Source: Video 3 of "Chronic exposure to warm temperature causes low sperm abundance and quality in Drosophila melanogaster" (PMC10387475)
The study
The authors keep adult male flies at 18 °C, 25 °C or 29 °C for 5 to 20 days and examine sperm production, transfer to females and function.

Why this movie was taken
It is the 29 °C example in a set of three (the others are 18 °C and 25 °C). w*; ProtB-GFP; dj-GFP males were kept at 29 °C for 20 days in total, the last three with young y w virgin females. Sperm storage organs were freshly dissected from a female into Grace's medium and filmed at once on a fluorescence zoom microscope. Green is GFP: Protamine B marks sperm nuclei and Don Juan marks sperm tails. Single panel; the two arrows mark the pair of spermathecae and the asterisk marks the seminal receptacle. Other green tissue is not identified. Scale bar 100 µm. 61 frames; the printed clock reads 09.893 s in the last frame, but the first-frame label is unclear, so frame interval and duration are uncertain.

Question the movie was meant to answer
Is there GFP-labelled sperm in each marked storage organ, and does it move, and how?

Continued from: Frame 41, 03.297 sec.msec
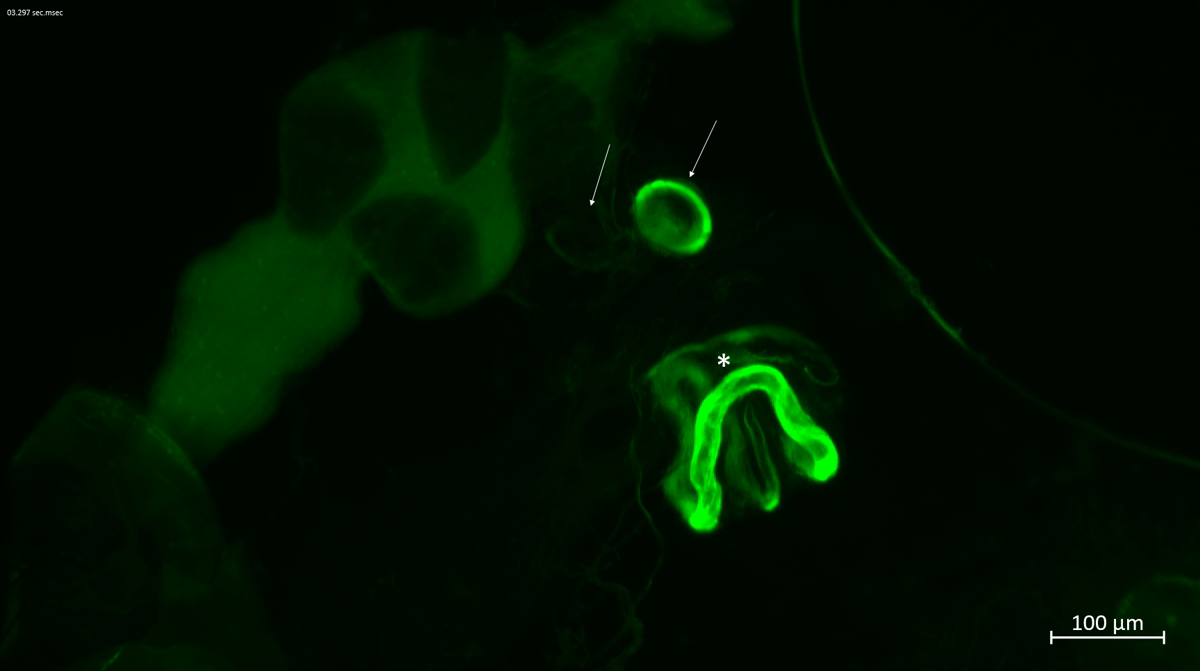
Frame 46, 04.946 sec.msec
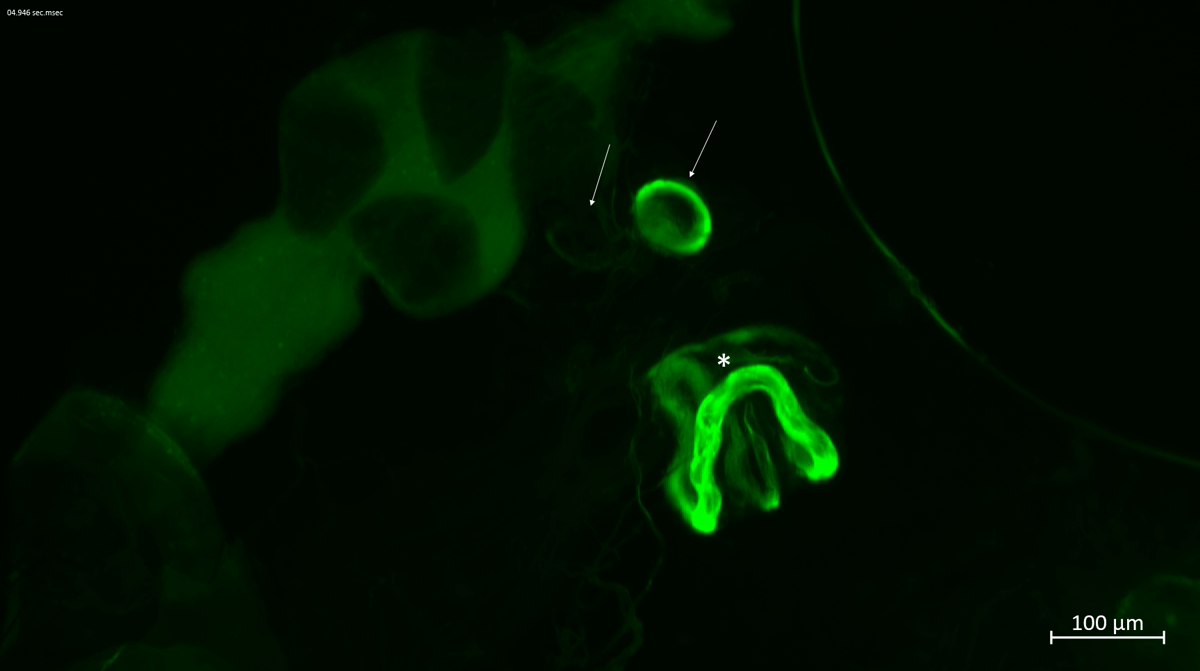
The sperm in the spermatheca-side limb buckle again, so the straightening just seen was one phase of a repeating cycle. The smooth lengthwise bundles of Don Juan-GFP tails break up over about the first second into wavy, crossing strands with dark gaps, and the limb's outline kinks where it joins the arch. Beating tails confined in the tubule could fold this way; a ring of muscle tightening at the kink could add to it.

In the outer bend, the dark pocket fills as tails close into a broader, denser mass, while the arch loses much of its dim core. Neither bend empties, so this is again re-sorting rather than transport.

The middle loop's two strands draw together and cross, while its tip stays dim; movement there explains its changing signal without requiring sperm to leave. The dim limb and coil nearby also reshape, their bands becoming clearer, so fainter receptacle segments move too, or shift in focus. In the brighter spermatheca the interior dims on one side while the rim holds still, which fits slow shifting of tails. The faint one's remaining head stays near the wall.

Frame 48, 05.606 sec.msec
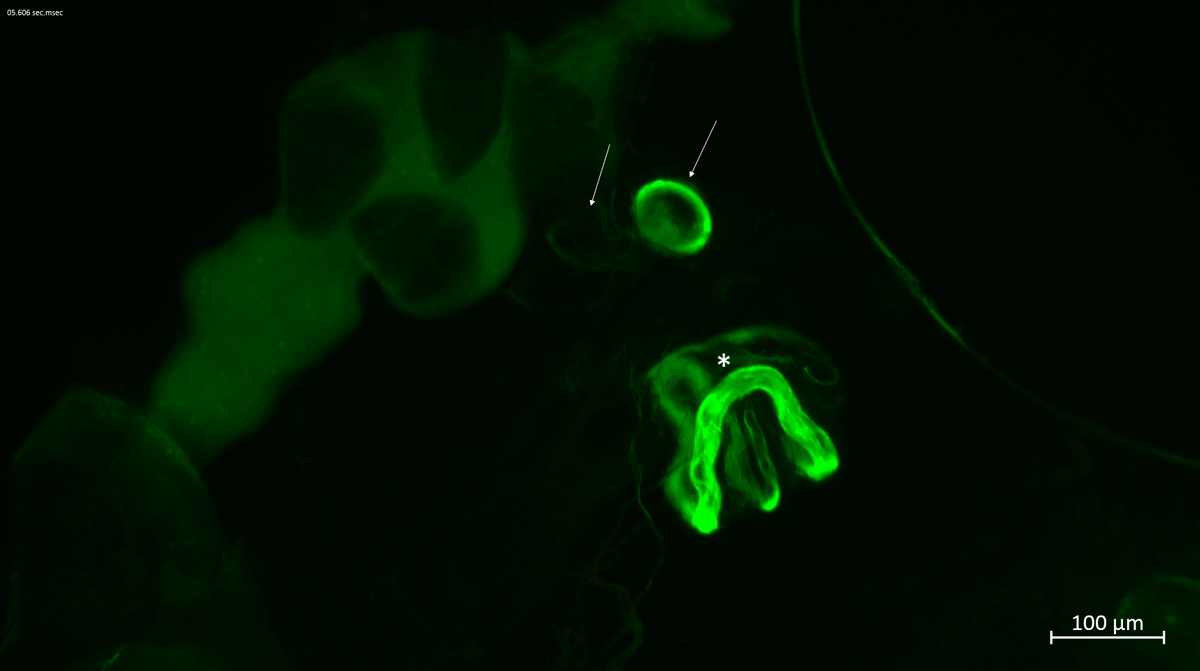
The sperm in the middle receptacle loop become easy to see again, which argues against the earlier suggestion that some had left. Its two Don Juan-GFP strands, crossed at the start, separate over the two-thirds of a second into an open hairpin, and its dim tip brightens progressively into a dense spot. Tails may be re-gathering at the turn, or the loop may be tilting back into focus; either explains the earlier dimming without outflow. The dim coil nearby also opens its dark centre again, consistent with reversible movement of the tubule or its contents.

In the outer bend, the dense mass loosens within the first third of a second, as tails spread into a mesh around a pocket and the tip then stays compact. On the spermatheca-side limb, the waist above the plug fills out while a dark gap opens higher up between wavy strands, so the buckle changes place rather than simply straightening. Beating bundles could shift it this way, as could a moving contraction. Muscle is indeed active in this preparation: the unmarked tissue beside the spermathecae, probably the hindgut with its rectal papillae, indents by about 10 µm on one side. The brighter spermatheca's interior changes modestly.

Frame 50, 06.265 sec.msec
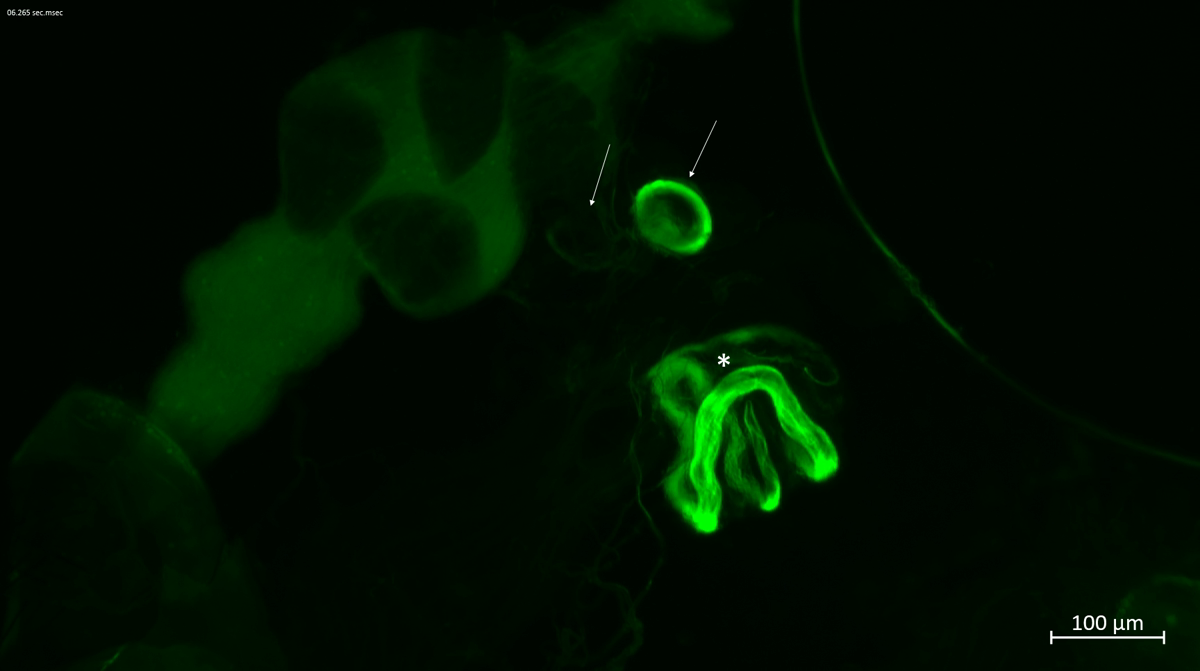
The sperm in the spermatheca-side limb straighten again, completing another buckle-and-realign cycle in about two-thirds of a second, faster than the earlier one. The Don Juan-GFP strands around the open gap first collapse into a crossing mesh, then run lengthwise as a smoother bundle, with only a slight bend left above the dense tip. Because strands cross before they align, beating tails sliding past one another probably drive the change, although circular muscle relaxing around the limb could give them room.

The outer bend changes less: its tip stays about equally dense, and lengthwise strands run into it from the limb above. The two ends of the loop therefore need not be doing the same thing at once. The arch regains two wall-side bands.

In the middle loop, the dimmer limb's strands become wavier and more distinct toward the still-bright tip, so sperm there probably keep moving, with focus contributing. The brighter spermatheca shows no clear rearrangement over this short interval, and the faint one's remaining head holds its place.

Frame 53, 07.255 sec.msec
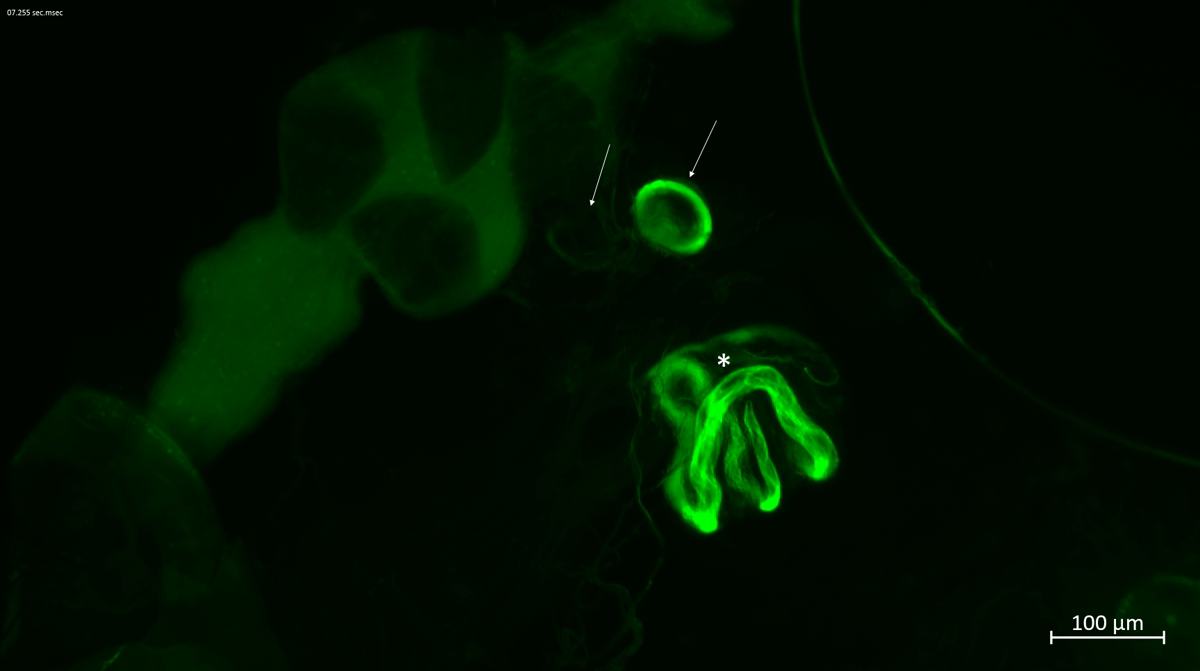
The sperm in the large receptacle loop go from ordered to buckled again, and the disorder appears near the bends before it shows clearly on the arch. On the spermatheca-side limb, the smooth Don Juan-GFP bundle kinks above the dense plug over about two-thirds of a second, then its strands curl into a small bulb below a waist, much like the bulb and ring seen there before. The outer bend swells more gradually from a compact plug into a rounded bulb with a dense core. On the arch, the strands separate into crossing loops mainly in the last third of a second.

Both ends loosen over the same second, which may reflect mechanical coupling, through long tails or tubule muscle, or mere coincidence. Recurring curls favour beating tails buckling in confinement, but a muscular constriction at the waist remains possible.

The middle loop's strands shift while its tip stays dense. The brighter spermatheca shows no clear rearrangement.

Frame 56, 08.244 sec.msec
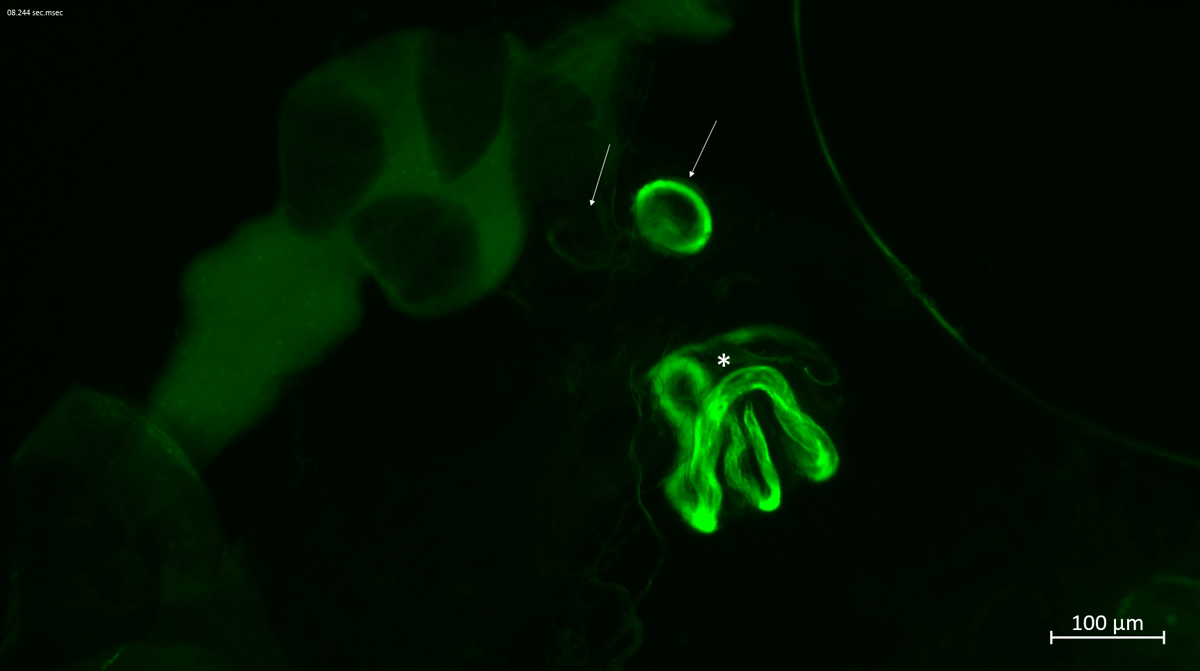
The sperm at the outer bend of the large receptacle loop unpack, in the most complete loosening there for several seconds. The dense Don Juan-GFP core first shifts toward the bend's outer wall, then thins over the last two-thirds of a second or so as strands fan into a mesh that fills a widened lower limb. Tails probably slide apart and turn back along the wall; relaxing muscle could give them the room.

On the spermatheca-side limb, the bulb persists but its open curl fills with crossing strands, while the waist above sharpens and the limb turns wavy. The plug at its tip stays dense, so the two ends do not change in step, which weakens the case for tight mechanical coupling. A held constriction at the waist would fit, as would a stable buckle in the bundle.

The arch's crossing loops realign lengthwise, and tails in the middle loop's bright limb curve into an open hook above its dense tip. The brighter spermatheca shows no clear rearrangement.

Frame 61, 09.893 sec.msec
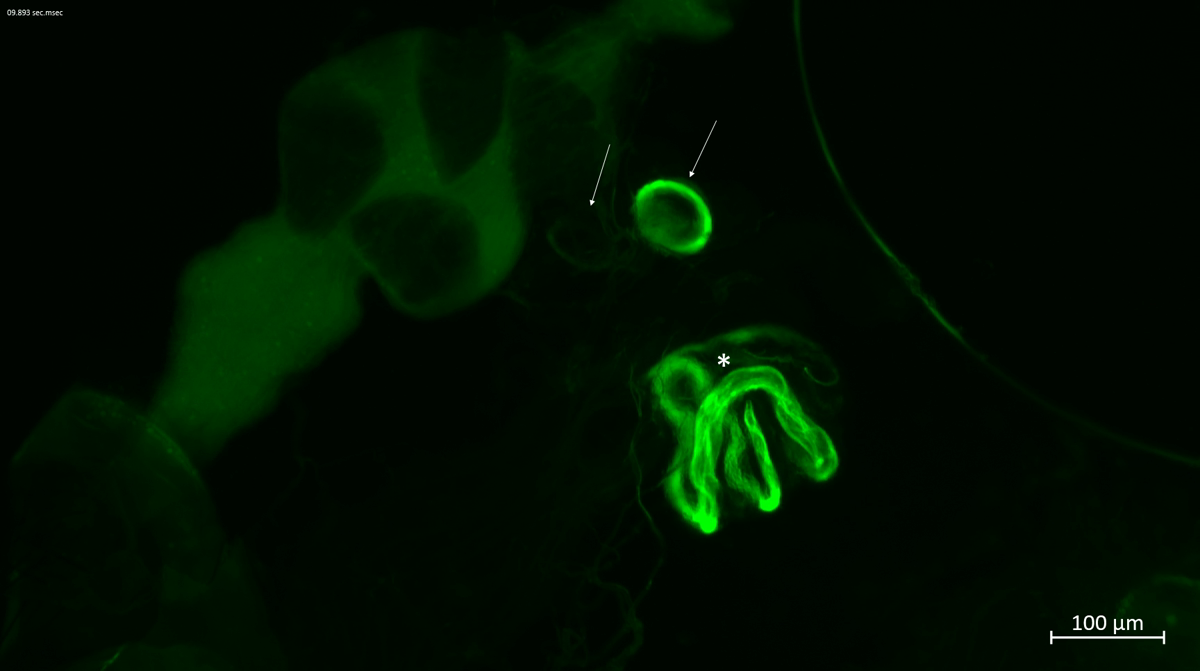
The sperm at the spermatheca-side bend unpack last: the dense plug persists for about a second, then shrinks to a small tip as Don Juan-GFP tails separate into a narrow hairpin around a dark gap. The hairpin appears to continue into the dimmer limb alongside, so that limb is probably the next stretch of the same tubule. The outer bend first compacts for about two-thirds of a second, then reopens into a U below a pinched, strand-crossed neck. The arch recovers its two bands late. Beating tails repeatedly sliding and buckling explain this well, but tubule contraction cannot be excluded: in the probable hindgut nearby, the indentation relaxes and passes on along the wall, as a peristaltic wave would.

The middle loop changes little. In the brighter spermatheca, the interior signal becomes more diffuse within a fixed rim, as if tails shift there again. The faint one keeps one head near the wall.

The movie thus shows abundant, actively re-sorting sperm in the receptacle, without visible net transport, sperm that probably shift slowly in one spermatheca, and at least two sperm, one of them seen swimming, in the other. Exposure to 29 °C did not abolish transfer, storage or motility here, but one female cannot show whether sperm number, beating or fertilising ability was reduced.

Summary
The mated female stores sperm in a folded, blind receptacle and two spermathecae. The printed clock runs evenly from -9.893 to 9.893 s, one frame every 0.33 s. The receptacle stays densely filled with GFP-labelled strands, probably Don Juan-marked tails, that continually re-sort. By -8.574 s strands had rearranged while the brighter spermatheca stayed in place. From about -6.3 s the outer bend of the large loop opened and closed repeatedly; by -4.946 s the spermatheca-side bend joined in, loosening into a hook before repacking, and a ring of tails opened above it twice. Bundles buckled at 1.319 s, straightened by 3.297 s, buckled at 4.946 s and straightened again by 6.265 s. Around 8.2 to 9.893 s both bends loosened. The receptacle's total signal fell by only about 5 to 6%, so sperm churned without resolved net transport. In the faint spermatheca at least two rod-shaped heads were visible, and a head glided along the wall from about -7.6 to -5.3 s, then one crossed the capsule at roughly 20 µm/s from about -2.3 to -1.0 s. Crossing strands favour beating tails that slide and buckle in confinement. The tubule itself also appears to move, so muscle may contribute; individual beats were not resolved.

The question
All three marked organs hold labelled sperm. In the receptacle they move by local sliding, crossing, bending and repacking: compare the buckled spermatheca-side limb at 5.606 s with the straighter one at 6.265 s. Active beating is likely, though passive displacement by the tubule is not excluded there. The brighter spermatheca holds sperm coiled round its rim; its interior regroups repeatedly, most clearly near 0 s, by far more than static tissue changes, so slow sperm movement is likely, with focus a lesser possibility. The faint spermatheca holds very few sperm; the movie's legend counts fewer than 10. At least one swims lengthwise across a still capsule, which tubule squeezing cannot explain. The legend scores motility as normal in all three organs. In the 18 °C and 25 °C movies both spermathecae are strongly labelled and the receptacle sperm also re-sort, so the visible difference here is the poorly filled capsule. One female per temperature cannot show that heat caused it.

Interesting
First, several receptacle segments change together. The middle loop loses more than half its signal between about -4.3 and 4.3 s and then recovers; its fainter limb and the coil follow it, while the arch and outer limb brighten as it dims. The brighter spermatheca's rim hardly changes. The receptacle may be contracting or tilting as a unit, through focus, which would weaken a purely sperm-driven explanation. Confidence is moderate to high that they change together, low for the cause. Isolated female tracts are known to contract spontaneously (PMC1526757). Fast volumetric imaging with labelled muscle, a muscle calcium reporter and immotile sperm would test this.

Second, the unmarked tissue beside the spermathecae, probably hindgut with rectal papillae, begins to indent near 4.9 s, reaches about 15 µm near 6.9 s, and by 9.9 s the indentation has moved some 45 µm along it. This looks like peristalsis, so muscle in the dissected preparation remains active, but it says nothing direct about the receptacle's own muscle. Confidence is high for the travelling shape change, moderate for the tissue's identity. Blocking contraction while filming both tissues would test whether the receptacle's movement is muscular.

Third, the two spermathecae are filled very unequally. The faint capsule acts as a built-in control for cuticle glow, and its rim is several times dimmer, so the other capsule's rim is mostly sperm. Confidence is moderate to high. Head counts in many females at each temperature would show whether heat makes such poorly filled capsules commoner.

